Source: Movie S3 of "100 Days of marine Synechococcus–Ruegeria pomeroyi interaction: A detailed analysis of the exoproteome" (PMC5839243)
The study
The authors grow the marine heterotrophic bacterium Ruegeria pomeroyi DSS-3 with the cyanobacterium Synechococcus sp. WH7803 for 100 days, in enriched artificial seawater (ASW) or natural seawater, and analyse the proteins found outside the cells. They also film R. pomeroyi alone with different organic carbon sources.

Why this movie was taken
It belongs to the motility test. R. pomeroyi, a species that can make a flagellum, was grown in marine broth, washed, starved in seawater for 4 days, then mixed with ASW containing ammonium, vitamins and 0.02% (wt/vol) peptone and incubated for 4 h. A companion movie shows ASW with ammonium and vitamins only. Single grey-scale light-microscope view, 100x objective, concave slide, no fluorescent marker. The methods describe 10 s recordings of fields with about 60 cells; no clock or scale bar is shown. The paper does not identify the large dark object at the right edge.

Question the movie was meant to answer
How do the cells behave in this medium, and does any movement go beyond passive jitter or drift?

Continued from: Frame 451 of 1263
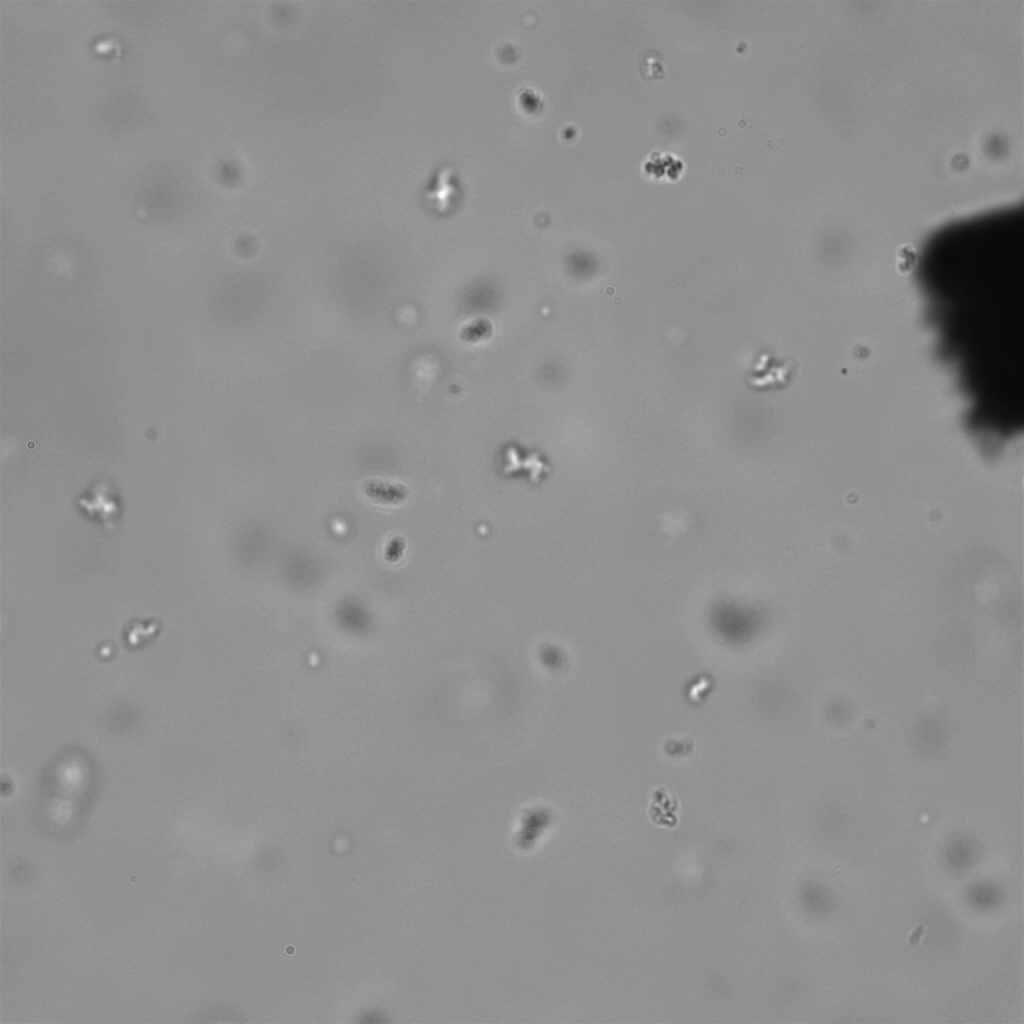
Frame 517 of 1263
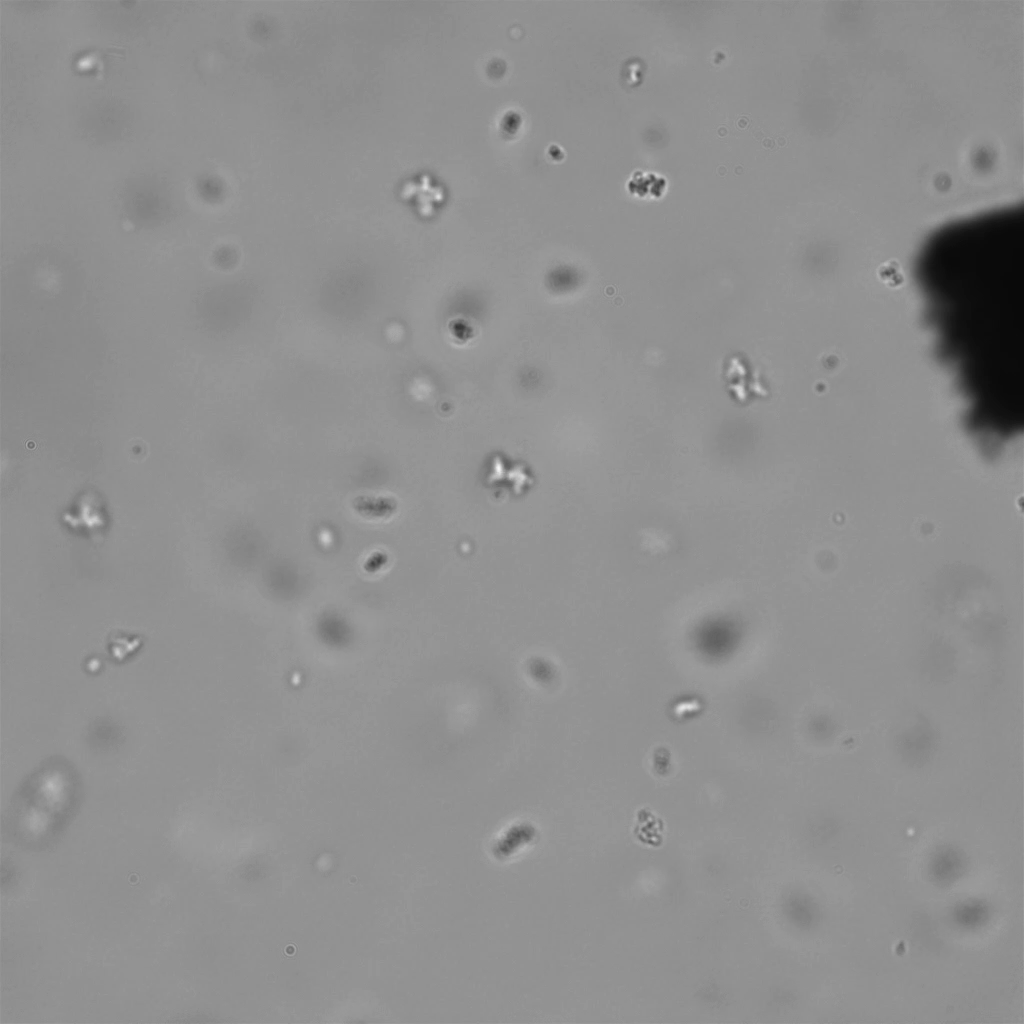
One small *R. pomeroyi*-sized body now gives a further good case for swimming. The body that appeared late in the last interval, beside the blurred body above centre, runs down to the bright branched central clump, overlaps it, and emerges just beyond its lower edge. It moves seven to eight times as fast as its neighbours in fairly even steps along a nearly straight path, as expected for a cell driven by a flagellum and not for Brownian jitter. It travels broadly with the flow, but the clump and lone bodies along its route do not speed up, so a local current is unlikely. It dims from bright to dark, probably through a change of depth. It does not visibly slow or stick at the clump, and may pass above or below it.

The body that entered at the lower edge keeps rising beside the granular clump as a blurred disc, still against both components of the drift and nearly four times as fast. The upward-moving body above centre climbs on, then fades from focus. The rod, other lone cells and clumps ride the flow; several clumps turn, one opening into a cross-like form, without visibly shedding cells.

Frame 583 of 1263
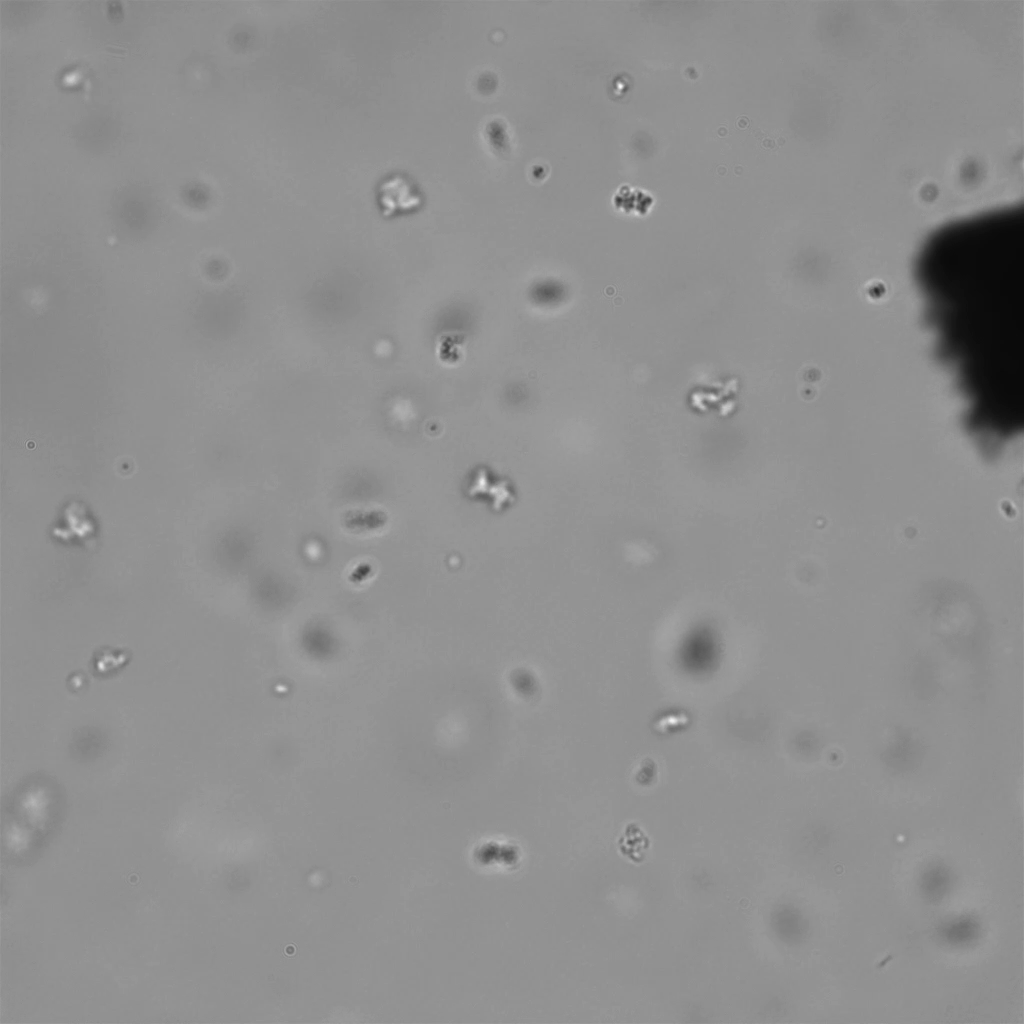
The *R. pomeroyi* body that ran past the bright central clump keeps going, which strengthens the case for flagellar swimming. It leaves the clump behind, heads down to a small lone body below at about eight times its neighbours' speed, overlaps it, and comes out on the far side as a dark blur that fades from focus. The lone body neither jumps nor changes course, so the two did not stick together and probably lay at different depths.

A second swimmer persists: the body that entered at the lower edge goes on climbing, now as a faint blurred disc to the right of the bright rod and about five times as fast as the drift it opposes.

The rest of the population stays passive. The slender rod turns to show its length but only follows the drift, and several clumps roll without shedding cells. The bright clump near the dark object goes about twice as far sideways as many neighbours, though so large a clump is unlikely to swim. Flow speed probably varies with depth, so I now consider the dark body that overtook the left clump weaker evidence of swimming than I suggested.

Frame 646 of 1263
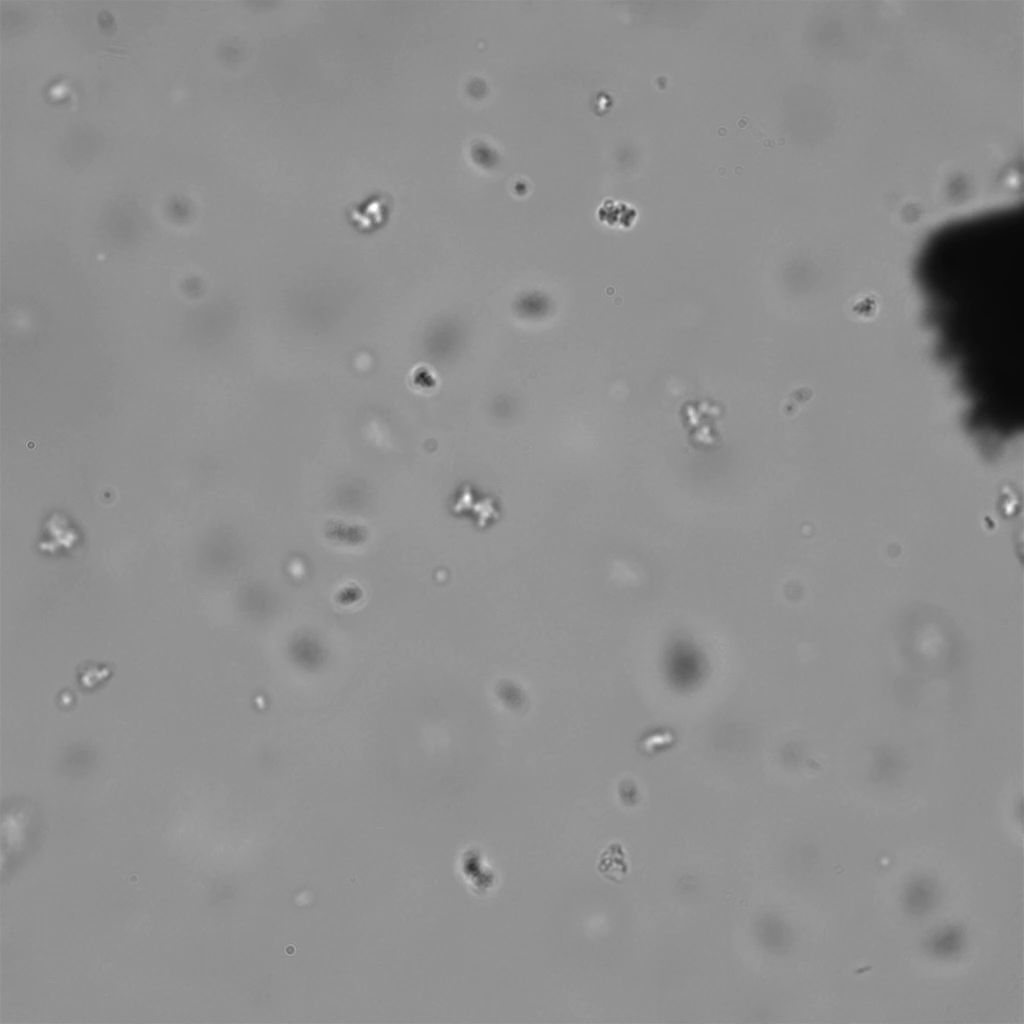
One *R. pomeroyi* body still probably swims, although it is easy to miss. The body that entered at the lower edge keeps climbing through the lower right as a faint disc far from focus, against both components of the flow and about four times as fast as its neighbours. Holding one heading for so long fits flagellar propulsion better than jitter. The fast body that passed the lone cell below the central clump does not return to view. Everything else visible travels with the flow, so motility with peptone looks rare.

Unequal speed alone is again a poor sign of swimming. The compact clump above centre left moves nearly twice as far as many neighbours, pulling clear of the blurred body it overlapped, so those two were probably at different depths and not attached. Depth-dependent flow is likelier than coordinated propulsion by so many cells.

Cell-to-cell adhesion holds while clumps turn: the bright branched clump near the dark object swings upright, and the lowest elongated one tilts, with no visible shedding. A pair of small bodies between that bright clump and the object also rotates together, suggesting two joined cells, though whether by adhesion or unfinished division is unclear.

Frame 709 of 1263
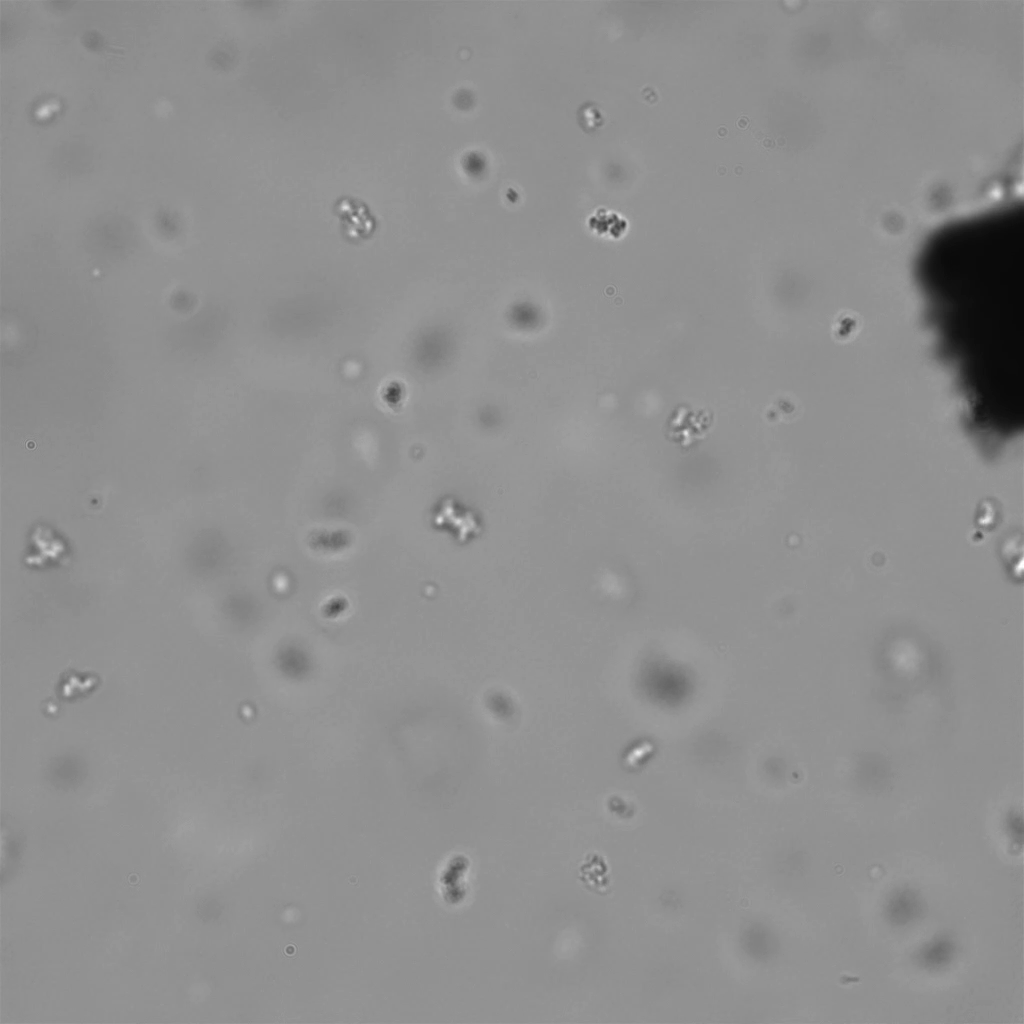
The same faint *R. pomeroyi*-sized body keeps climbing through the lower right, against both components of the drift and nearly five times as fast, so at least one cell still probably swims. It lies far out of focus, which suggests that other swimmers at such depths could pass unseen. On the left a second faint disc moves almost level and about four times as fast as its neighbours; it shares their sideways direction but does not sink, so it is only suggestive.

Most in-focus single bodies and blurred ones move down and sideways with the flow in small, even steps. The movie cannot say whether these cells lack flagella, keep them idle, or have too little energy after starvation. The compact clump above centre left again goes about twice as far sideways as most neighbours while descending about as much, so a faster fluid layer remains the likeliest cause. Below the dark object, a bright clump gains on a small dark body, but their different speeds suggest they are not attached.

Clumps turn without visible shedding: the upper left one opens into many small lobes and the lowest elongated one swings upright. The small pair near the dark object again turns as a unit, supporting a physical link.

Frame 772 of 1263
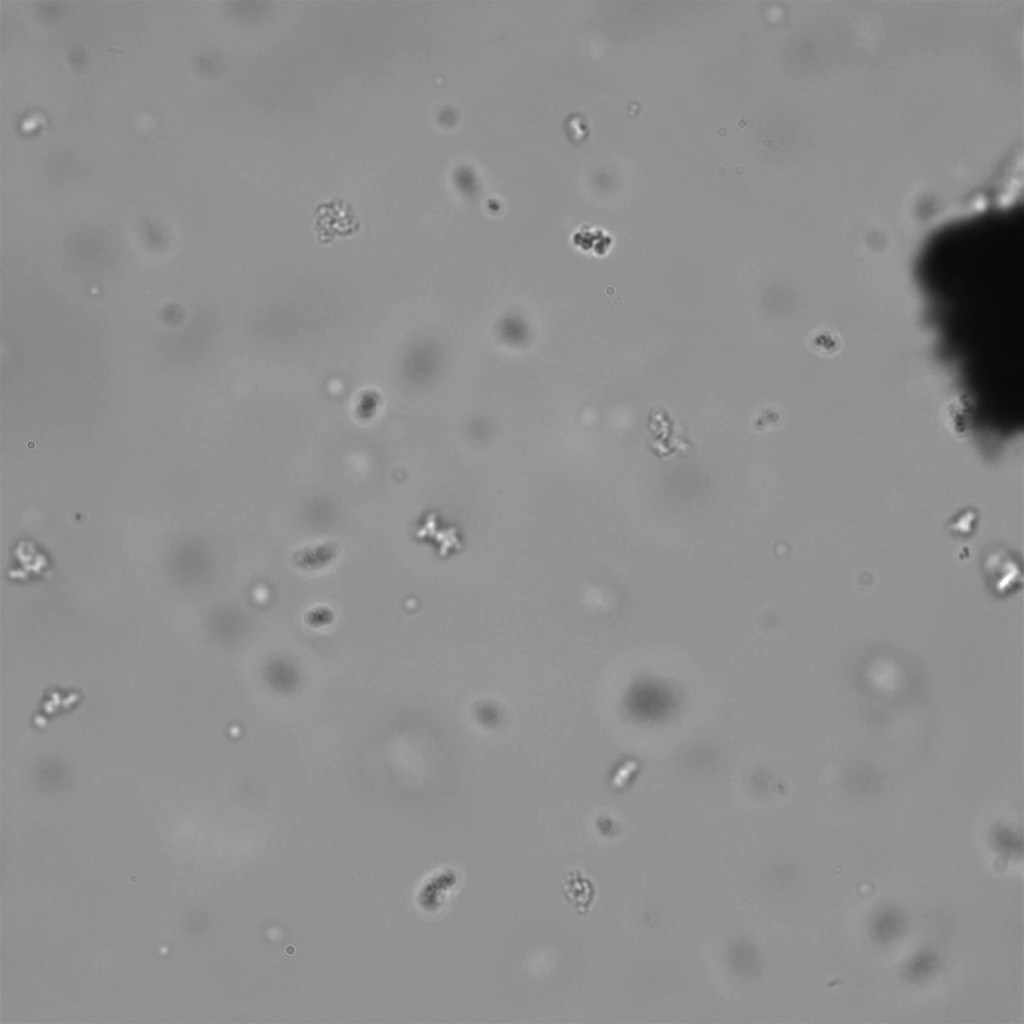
Passive transport accounts for nearly all of the visible *R. pomeroyi* population. The exception is the faint disc that has been climbing since it entered at the lower edge: it keeps rising and moving toward the dark object's side, against the drift and about four times as fast, so it remains a probable swimmer although very far from focus. Other lone bodies, sharp and blurred, move down and sideways in small steps, and the slender rod turns and foreshortens without outrunning its neighbours. A small bright body comes into view near the lower left, but its track is too short to call motile.

A clump emerges from behind the lower edge of the dark object, carried into view by the flow past that fixed outline. Just below, the bright clump keeps outpacing the small dark body beside it, further evidence that they are separate. At lower left, a bright single body closes on a lobed clump until they nearly touch; this could begin adhesion, but overlap at different depths is as likely.

The upper left clump moves sideways but hardly sinks, probably because of local flow. It and the branched clump near the object turn to show many units without visibly shedding any, so adhesion holds.

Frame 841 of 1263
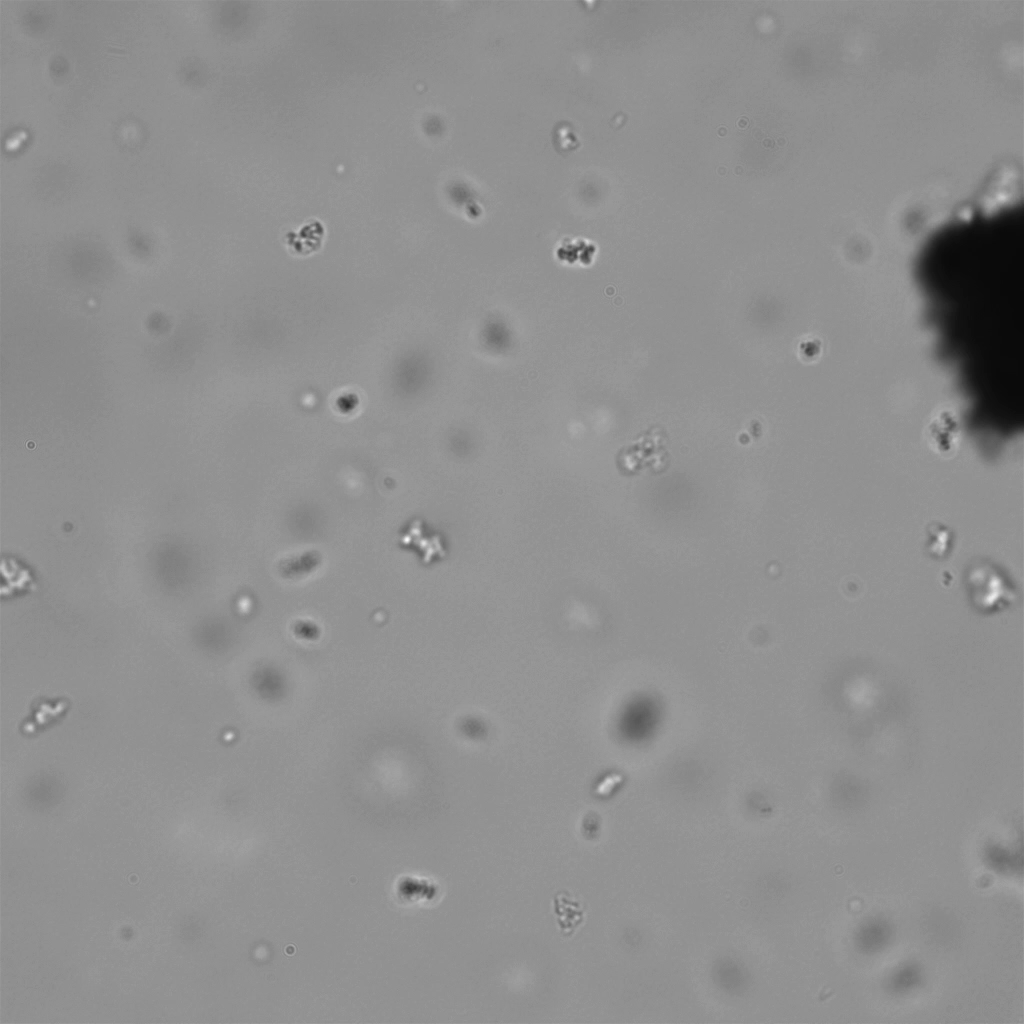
A small *R. pomeroyi*-sized body now gives one of the strongest cases for swimming. It comes into view in the upper left as a faint disc, climbs straight to the upper left clump, overlaps it, and goes on above it as a sharp bright dot. It moves against both components of the flow and about thirteen times as fast as its neighbours, far beyond drift or jitter, so flagellar propulsion is the likeliest cause. It does not pause at the clump and probably passes at another depth.

The small bright body at lower left turns dark as it moves sideways and rises while its neighbours sink. Its track is continuous, so slow swimming is possible, though at only about twice the drift speed local flow could mimic it. The faint disc climbing at lower right reaches the clump beneath the dark object and is lost there.

The single body that had closed on the lobed clump at lower left drifts and tilts with it, keeping nearly the same spacing, so attachment is more plausible than I first judged. Above centre, a small dark body moves sideways about four times as far as its blurred neighbour and overlaps it, which layered flow could explain. Other clumps roll without visibly shedding cells.

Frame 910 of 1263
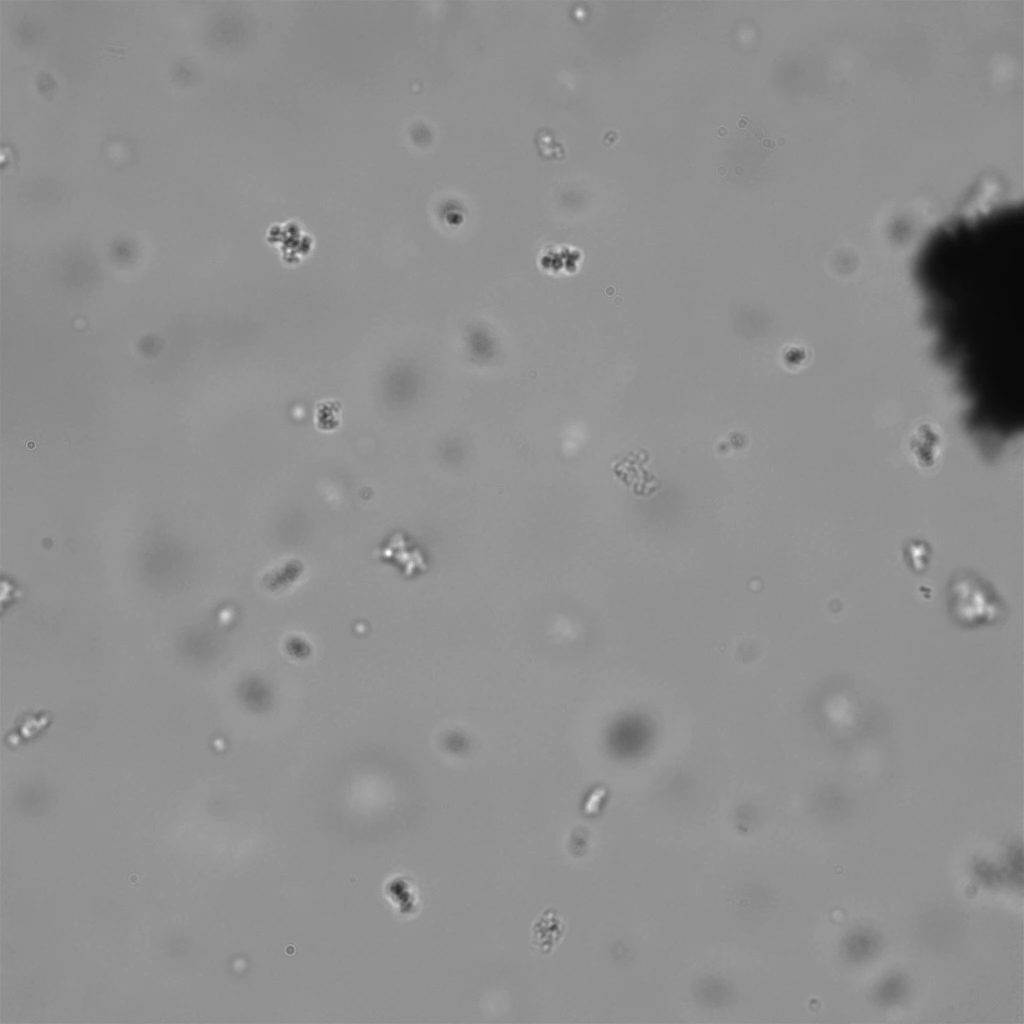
The fast *R. pomeroyi* body from the upper left keeps climbing beyond the upper left clump and leaves through the upper edge, still about thirteen times as fast as its neighbours and against their descent. It fades from bright to a faint ring and sharpens to a dark dot on the way, probably by weaving through focus. Two successive intervals on almost one heading make flagellar swimming hard to doubt. The slower body at lower left also keeps rising a little before it blurs away, so slow swimming there stays possible.

One other candidate weakens. The small dark body above centre that I saw outrunning its blurred neighbour now keeps pace with the sharply focused clumps around it, while the blurred neighbour sinks more. Shared motion among bodies of such different size points to a common fluid layer, not propulsion.

Adhesion holds. At lower left, the lobed clump and its single companion again travel as a unit, and the small pair left of the dark object stays close while turning. In contrast, the compact clump left of centre closes on a bright lone body through unequal drift, without touching. The lowest elongated clump swings toward upright, and the upper left clump opens into a cross-like form, neither visibly shedding cells.

